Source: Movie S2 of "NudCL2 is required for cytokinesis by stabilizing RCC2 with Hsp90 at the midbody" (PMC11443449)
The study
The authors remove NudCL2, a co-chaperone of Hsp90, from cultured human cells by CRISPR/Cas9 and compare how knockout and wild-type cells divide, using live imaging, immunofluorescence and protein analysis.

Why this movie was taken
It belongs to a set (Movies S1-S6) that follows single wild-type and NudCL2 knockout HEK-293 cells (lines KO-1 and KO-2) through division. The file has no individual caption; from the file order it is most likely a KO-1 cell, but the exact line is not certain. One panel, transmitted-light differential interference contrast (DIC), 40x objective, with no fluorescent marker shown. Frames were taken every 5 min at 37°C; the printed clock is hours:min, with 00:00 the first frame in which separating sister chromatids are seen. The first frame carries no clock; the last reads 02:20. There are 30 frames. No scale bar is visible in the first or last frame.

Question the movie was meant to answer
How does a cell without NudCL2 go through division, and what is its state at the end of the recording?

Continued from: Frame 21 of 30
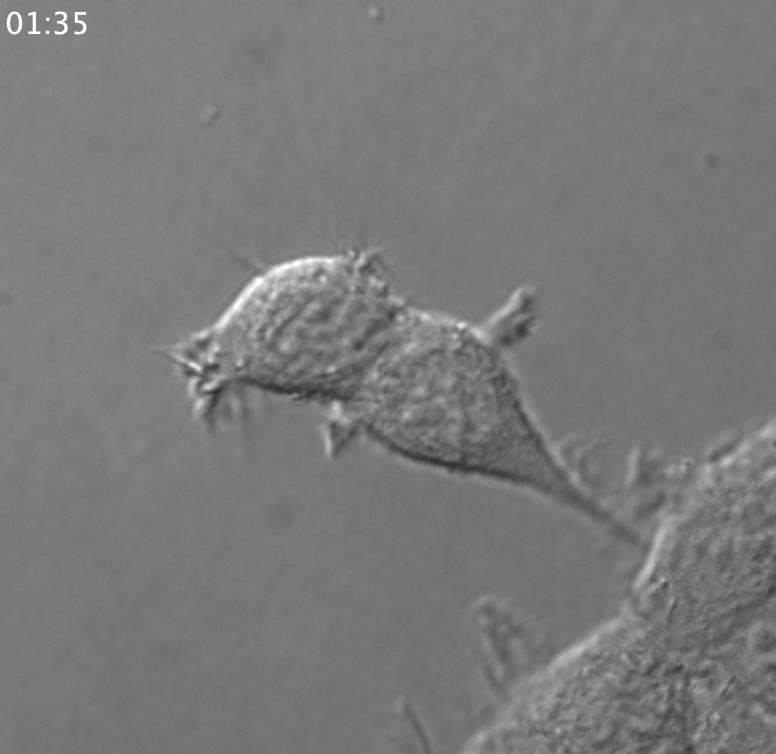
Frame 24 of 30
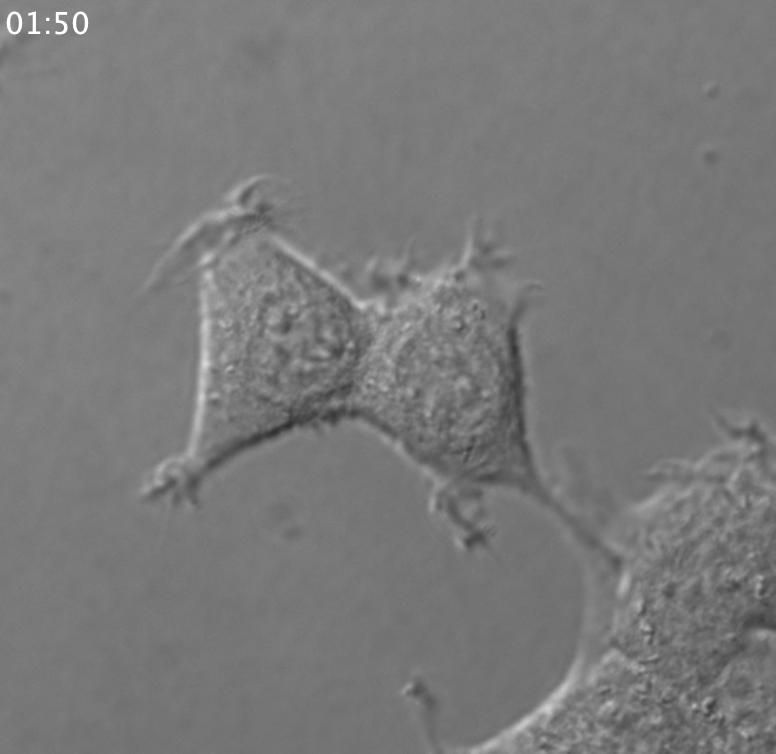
Both daughters have regained their grip and flattened against the substrate, so the upper one's collapse at 01:35 was a reversible setback. That daughter stayed domed until 01:40, pushed out a thin, organelle-poor margin by 01:45, then pulled its far edge nearly straight between two widely spaced tufts by 01:50. This order fits Rac- and Arp2/3-driven protrusion laying down adhesions that actomyosin then loads. The lower daughter has widened too, with new ruffles on its outer shoulder and a tuft on the opposite flank, so its process to the neighbour no longer dominates its shape.

That process persists, and the neighbour has spread a thin veil with a smooth concave margin near the contact. This supports mechanical coupling, though the neighbour may simply be protruding there.

The sisters still meet at a waist notched on both flanks, each with one visible nucleus. Even this outward pull leaves the waist more than half as wide as the metaphase cell, whereas the probable wild-type sisters are by now joined by a long, thin bridge. Granular cytoplasm obscures the boundary, so firm adhesion over a bridge and a wide cytoplasmic connection both remain possible.

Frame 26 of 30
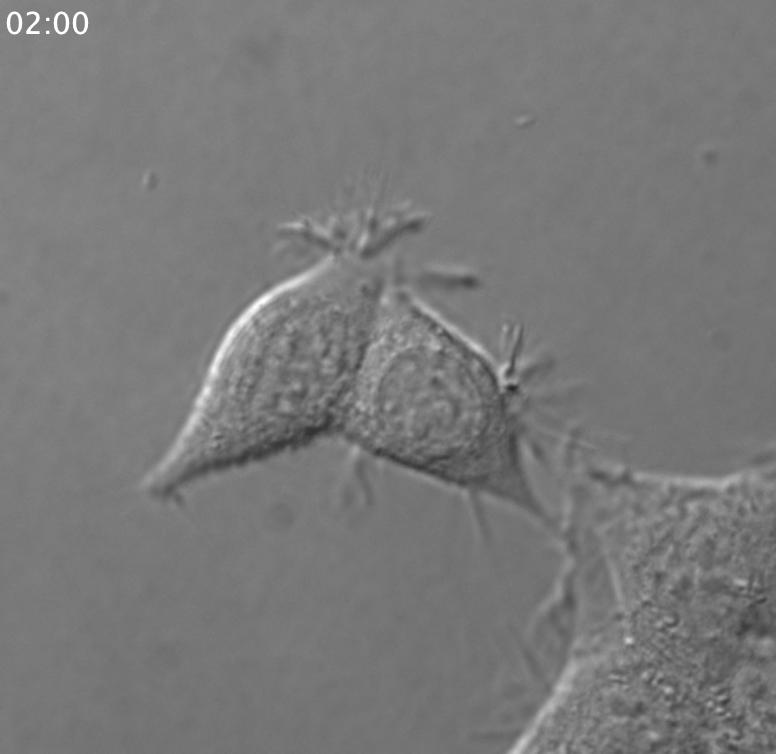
The sisters have exchanged outward pulling for a broader contact with each other. By 01:55 the lower daughter had lost its outer-shoulder ruffles, rounded there and stretched toward the neighbour. By 02:00 the upper daughter's far edge had bulged as its upper foothold was replaced by a fan of spikes beside the junction, while its opposite corner stayed anchored. Released tension on one side, with Rac- and Arp2/3-driven protrusion beside the contact, probably folded the pair into a V.

Their contact has lengthened in 10 min from over half to about nine tenths of the metaphase cell's width, and the outer notch has nearly filled as both lobes converge there. A long, sharp line marks it, as expected for two cells zipped together by cadherins, but a thin partition or overlapping lobes of one cell could look the same, and a midbody could lie hidden beneath it.

The neighbour has advanced a ruffled veil, and the gap to the lower daughter has shortened, so both sides contribute to this contact. The lower nucleus is sharply outlined, with coarse internal bodies, probably nucleoli.

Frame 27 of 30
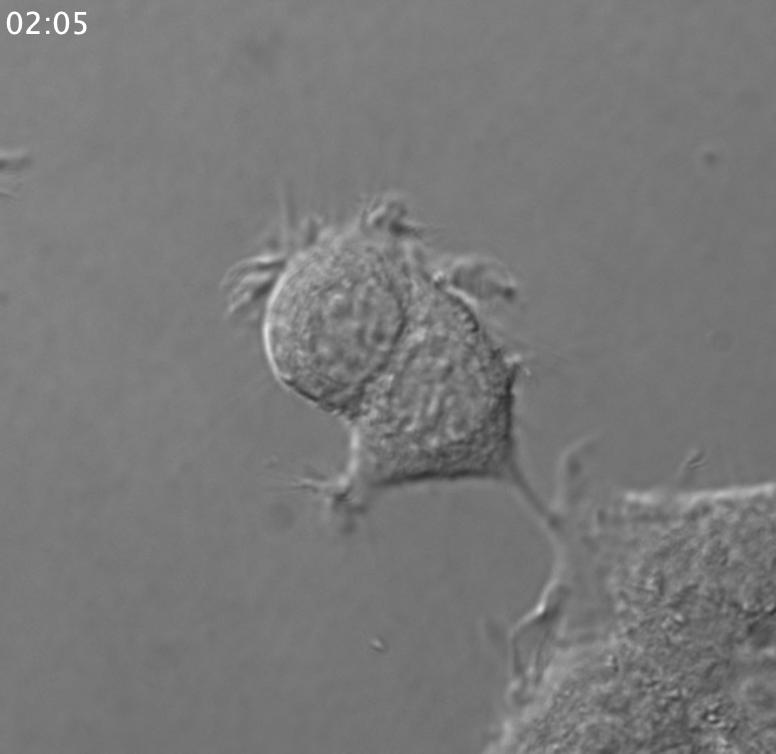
The sisters have swapped roles: the upper daughter has let go and rounded up, while the lower one now holds the pair down. Within 5 min the upper cell's long anchored corner has gone and its body has sprung back into a compact dome, as expected when a loaded adhesion fails and cortical actomyosin tension is released. Its fan of spikes has broken up into curled ruffles along its free edge, probably Rac- and Arp2/3-driven protrusion no longer tied to firm adhesions.

The lower daughter has built a foot beside the inner notch, where it had only thin spikes at 02:00. Its edge is strung nearly straight from there to the taut process still reaching the neighbour.

The boundary between the sisters now curves around the rounded upper cell, which bulges against or over its sister. Each lobe has one visible nucleus and can still change shape on its own, so some partition or tight waist probably persists between them, but the overlap could hide an uncut bridge or a wider opening. Over two hours after anaphase began, the upper daughter still cannot keep a stable spread shape.

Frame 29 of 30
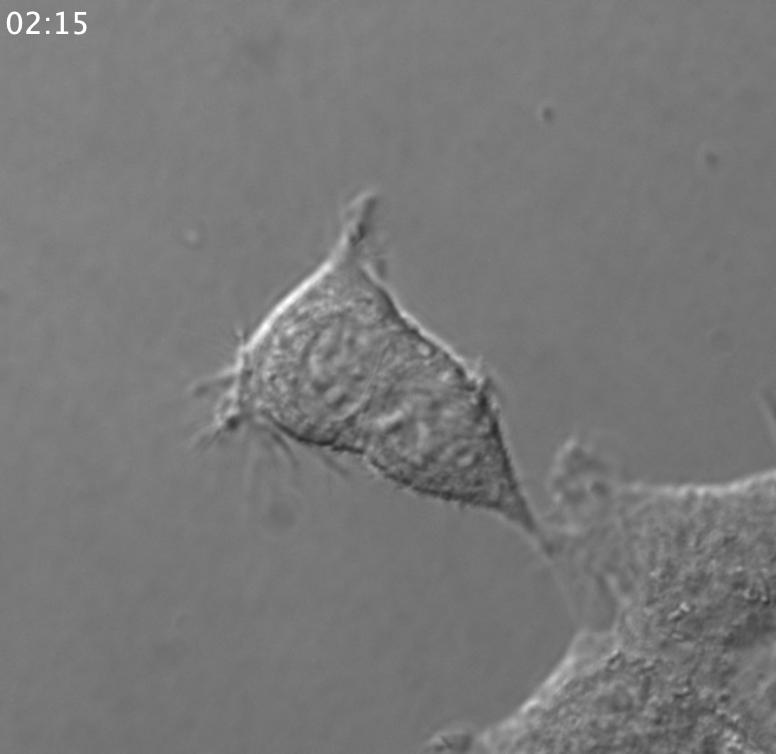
The sisters have swapped roles again: the upper daughter has re-spread within 10 min, while the lower one has given up its foot. At 02:10 the upper cell was already lower and broader, its loose ruffles reduced to a spiky corner and a tuft beside the junction. By 02:15 that tuft had become a long foothold with a taut edge running to the spiky corner, as expected when new adhesions take up actomyosin load. It appears to belong to the upper cell, though it began close to the boundary.

The lower daughter's foot shrank to a stub and then vanished, leaving it tapered toward the neighbour. Its process there has shortened as the neighbour's veil met it, so the pair may now be partly anchored through that contact.

The outer flank runs unbroken across both sisters. The line that crossed the pair at 02:10 is now faint, and only a slight inner notch remains beside the two nuclei. Sisters flattening against each other would look like this, but so would a cell whose furrow has largely given way; neither sister has moved off alone.

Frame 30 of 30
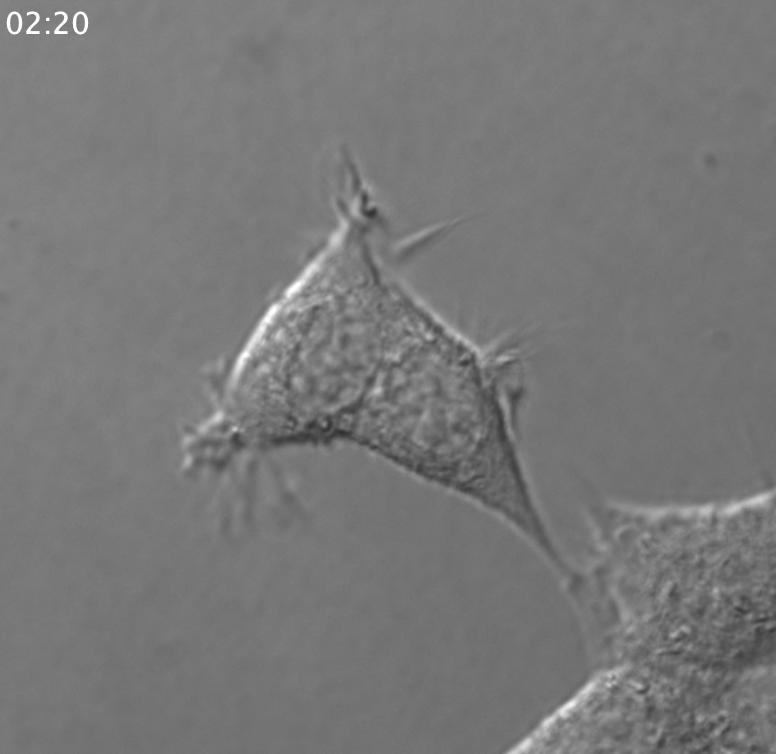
The pair ends the recording flattened and sharing one outline, so a single cell with two nuclei is now a leading possibility. The slight inner notch has opened into a smooth concave edge running from the upper daughter's clumped corner to the neighbour, and the opposite flank is also continuous. Actomyosin tension between these anchors would straighten the edge whether the sisters are fused or simply adherent. A line still rises from the inner edge between the nuclei but cannot be followed right across; it may be a membrane, a remnant of the furrow or a fold.

New stiff spikes, probably actin bundles, stand near the upper tuft and on the lower daughter's shoulder. The lower process now reaches further, while the neighbour's ruffled lobe has withdrawn, perhaps under shared tension.

In this probable knockout cell, anaphase, furrowing and nuclear rebuilding proceeded. The probable wild-type cell filmed alike is still uncut at 02:20 too, but its sisters stand apart on a long, thin bridge; here no such bridge ever appeared. The fault therefore probably lies in finishing the furrow or keeping it closed, rather than in a late cut. DIC cannot exclude two adherent sisters over a short bridge; a membrane or midbody marker would.

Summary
A dividing cell parts its chromatids with the spindle, pinches its cytoplasm with a RhoA-driven actomyosin ring, then cuts the midbody bridge while rebuilding nuclei and adhesions. This cell was a rounded sphere about 5 min before anaphase. It had elongated with polar blebs by 00:05, furrowed from both flanks by 00:10, and formed two compact lobes by 00:15. The waist did not visibly narrow further: it spanned about half the metaphase cell's width from 00:20 to 00:35, then stayed near two thirds through most of the second hour. A nucleus was outlined in the lower lobe at 00:50 and in both by 01:05.

Spreading then came in cycles: probably Rac- and Arp2/3-driven protrusion made footholds, and actomyosin tension pulled some loose, with collapses near 01:00, 01:35 and 02:05. From 01:30 a process linked the lower lobe to a neighbour. The contact between the lobes lengthened sharply after 01:50, and by 02:20 the waist was largely lost, leaving two nuclei within one shared outline.

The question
The movie answers partly. The cell began anaphase and furrowed promptly (frames 3–4), and each half formed one visible nucleus (frame 15), so no gross block appears in these steps. Time in metaphase cannot be judged, and DIC could miss small segregation errors. Failure to part by 02:20 is not itself abnormal: in Movie S1, probably wild type by file order, the daughters are still joined then. They are joined, however, by a long, thin bridge; that cell's neck was already below a fifth of its metaphase width at 00:10. Here no thin bridge ever appears, even when both lobes pull outward at 01:50 (frame 24). Movie S3, probably the second knockout line, cuts a narrow neck by 00:15, then its lobes come back together and also end side by side without a visible bridge. The likely weak point is therefore completing the furrow or keeping it closed, before the final cut, and a binucleate cell is the leading reading of frame 30. It is not proven: the line between the nuclei could be a membrane between adherent sisters, and in Movie S4, also probably wild type, the daughters sit close together for over an hour before a bridge is seen. Linking this to NudCL2 still needs many divisions, rescue and confirmed line identities.

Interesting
First, the junction's flank smoothed at 00:20–00:25 and was notched again by 00:30, but the waist stayed broad. The ring may never have closed, or may have closed and slipped, or overlap may hide a bridge. Loss of LIS1, which NudCL2 stabilises, makes furrows in mouse fibroblasts cut in and then regress, leaving binucleate cells (PMC7112955). NudCL2 loss also lowers myosin-9, the heavy chain of nonmuscle myosin IIA, in lung cancer cells (PMC7360774). Either could weaken the ring here, but nothing in this movie reports them. A membrane marker with anillin or myosin II in knockout, rescued and wild-type cells would show whether the ring stalls or reopens.

Second, the lobes repeatedly gripped, collapsed and spread again, often out of step. This could reflect weaker adhesion: lung cancer cells depleted of NudCL2 have fewer focal adhesions and faster but less persistent protrusions (PMC7360774). It could also be normal for an isolated HEK-293 cell; the probable wild-type daughters of Movie S1 stayed stretched, but they were held by neighbours at both ends. Paxillin imaging and traction force measurements in isolated cells of both genotypes would separate these.

Third, the process to the neighbour lasted from about 01:30 to the end and looked taut, so it probably carried force. In HeLa cells high tension on the bridge delays abscission and its release triggers it (PMC9730121), but here it is not clear that a bridge exists for tension to act on. Laser-cutting the process, or dividing isolated cells on micropatterns, while imaging tubulin and ESCRT-III would test it.

